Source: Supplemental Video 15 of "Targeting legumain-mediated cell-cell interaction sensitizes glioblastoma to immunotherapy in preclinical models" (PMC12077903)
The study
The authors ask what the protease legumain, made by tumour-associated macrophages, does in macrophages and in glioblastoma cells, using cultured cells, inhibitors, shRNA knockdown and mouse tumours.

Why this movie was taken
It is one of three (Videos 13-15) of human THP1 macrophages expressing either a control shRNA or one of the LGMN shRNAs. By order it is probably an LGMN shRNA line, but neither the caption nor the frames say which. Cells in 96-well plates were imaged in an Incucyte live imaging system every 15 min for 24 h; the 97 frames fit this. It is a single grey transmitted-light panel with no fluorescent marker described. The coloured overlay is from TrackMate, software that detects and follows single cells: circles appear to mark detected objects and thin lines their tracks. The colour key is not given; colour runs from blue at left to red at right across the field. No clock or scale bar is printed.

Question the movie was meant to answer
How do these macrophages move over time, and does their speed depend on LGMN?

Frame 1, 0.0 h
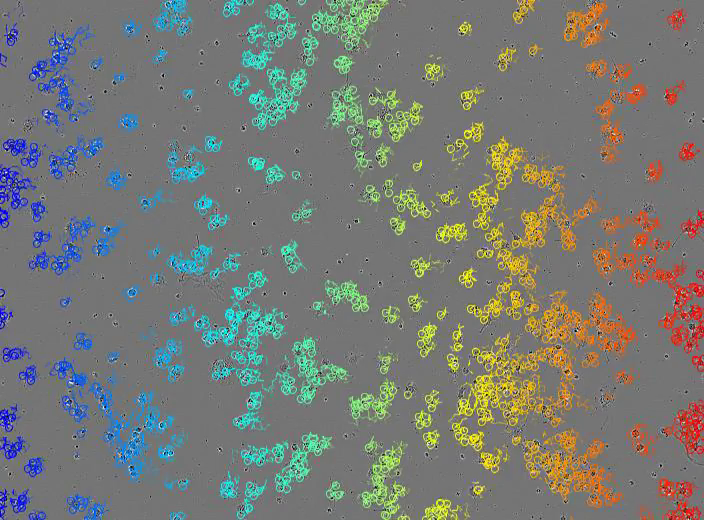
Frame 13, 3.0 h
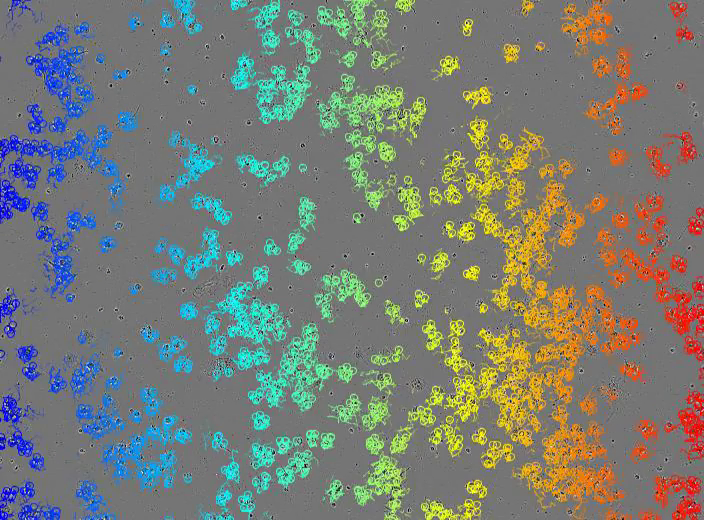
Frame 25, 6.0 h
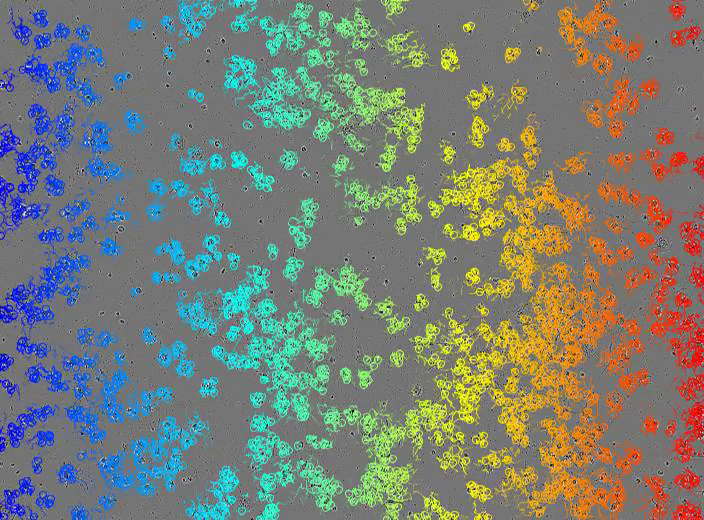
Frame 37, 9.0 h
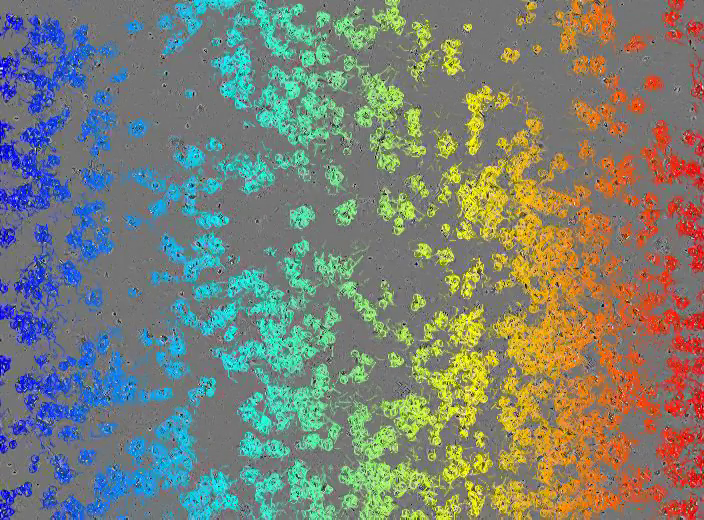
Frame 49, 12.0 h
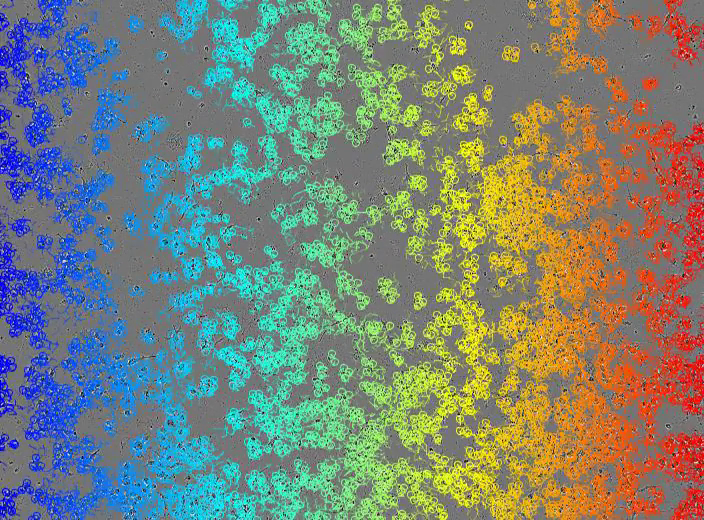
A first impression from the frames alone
Occupied area rises about fourfold in 22 h, with no clear source. Cells and tracks mark under a fifth of the field at 0 h and more than three quarters by 21-22 h. The rise is smooth and happens next to existing groups. The notes found no build-up of marking on stationary lone cells, so repeated detection is a weak explanation. Division alone would have to be fast for THP1 cells, and very fast if they were PMA-differentiated. Other candidates are initially stacked clumps unpiling into a monolayer, gradual flattening, or brief proliferation. A similar rise in the companion movies points to a shared culture state rather than LGMN. It matters because density changes strongly during a recording meant to measure speed.

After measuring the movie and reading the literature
Macrophage cover quadruples; the paper already plots growth
The area marked as occupied by macrophages grows about fourfold in 22 hours in this movie and in every comparison movie opened, and the paper's own supplementary curves already show steady, legumain-independent filling that it calls proliferation, although this movie cannot prove that division is the source.

The first reader's observation holds. Coloured marking covers 18% of the field at the start and 78% at 22 h, a 4.4-fold rise. One bump, at 8 h, is a whole-field jump shared by 4 of 4 movies tested, so a plate shift. Almost nothing appears on bare ground: four objects in 10 h. Sparse and dense blocks both grow.

The cause is not shown. There are no nuclei and no depth, so division could not be tested directly. The nearest test went partly against it: of 26 lone units followed until they merged or 8 h passed, 6 grew at least 1.6-fold, 18 kept their area and 2 shrank. Over five movies the growers were 22 of 121, and in all five the lone units grew more slowly on average than the field. Growing units merge and drop out, so this is biased low. Several of the six growers visibly become two-lobed or two clumps, as does another unit at top right. That fits division, or two cells separating; wholly separate pairs were counted automatically in 0 of 26 in main and 4 of 121 overall.

The marking also exaggerates. A lone object often carries three overlapping rings plus track lines, and one object in Video 9 gains rings with time. Most lone objects do not, but detections per cell in dense groups cannot be counted here.

The rise is not particular to this well. It is present in 5 of 5 other movies, including THP1 Videos 9, 13 and 14, BMDM Video 5 and sparse RAW264.7 Video 1. None is a flat control.

The paper has most of the answer. Supplementary Fig 2L shows the control and knockdown THP1 lines rising about 45-50 points by 24 h with no significant difference, and Fig 2M scores 83-88% as proliferating by dye dilution. The movie's 62-point gain, swollen by rings, is of that order. Against a simple division account, PMA normally arrests THP-1 cells, these cells were PMA-treated, and primary BMDMs, expected to divide slowly (general knowledge), fill the field as fast.

I put 55% on division as the largest contributor, with detection gain, spreading and unstacking sharing most of the rest. What is left beyond the paper is modest: the speed recordings themselves cross a fourfold change in cover. None of the figures I viewed (Supp Figs 1-2, Figs 1-2) plots speed against density, and I did not measure it. The finding is real, ordinary and essentially already plotted.

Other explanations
1) Detection or display gain (about 18% as the largest contributor): FOR, several rings per object; lone units grow more slowly than the field, so some field growth may come from extra detections or longer tracks in crowds; one object in Video 9 goes from 1-2 to 5-6 rings in frames 9-37. AGAINST, 18 of 26 lone units in main hold their marked area, bare ground itself disappears and dense raw texture fills it by frame 97. Detections per cell inside dense groups were not measurable.
2) Flattening and spreading after reseeding (about 15%): FOR, BMDMs rise equally and seeding-to-imaging delay is not given in the passages read. AGAINST, most lone units do not enlarge; but fixed-radius rings see spreading only if it adds detections, so not excluded.
3) Unstacking of clumps (about 10%): FOR, rise lies beside groups; a one-to-two event may be two cells separating; lone units grow less than the field. AGAINST, sparse blocks grow at least as fast as dense ones. No z data.
4) Settling or immigration (about 2%): AGAINST, 4 far new objects in 10 h in main; field-wide growth.

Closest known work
PMC12077903 (source; passages, Supp Figs 1-2, Figs 1-2 opened) is the nearest: same cell lines, instrument and time scale, rising LGMN-independent confluence. Left as new: only that the same filling happens within the speed-tracking recordings. PMC7347797 (opened): PMA blocks THP-1 S-phase entry and G2/M exit, under 10% intermediate DNA content by 24 h, with a small resistant subset possibly expanding at 48-96 h; same inducer, opposite expectation. PMC6397148 (opened): label-free tracking of neutrophils with cluster and over-detection problems; other cells and tracker. Search openings only, not opened: PMC8203323 (some THP-1 USP16-knockout clones not fully blocked by PMA), PMC6930372 (LGMN in THP-1-derived TAMs raised proliferation by CCK-8).

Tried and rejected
Dark- and white-spot counts as cell counts: debris and overlay occlusion dominate, with jumps near frames 96-97. Poisson-corrected cover: invalid for clustered rings. Radial autocorrelation for cell spacing at frame 97: no usable peak. Closed boxes: select units that neither move nor split (main 4-h median ratio 0.92 from about 8 sites; Video 9 1.58 from about 3 sites), so replaced by following lone units. First-frame masks of five movies are uncorrelated (-0.02 to 0.05), so not the same field. Video 1 is a weak comparison because its tracking links distant debris.

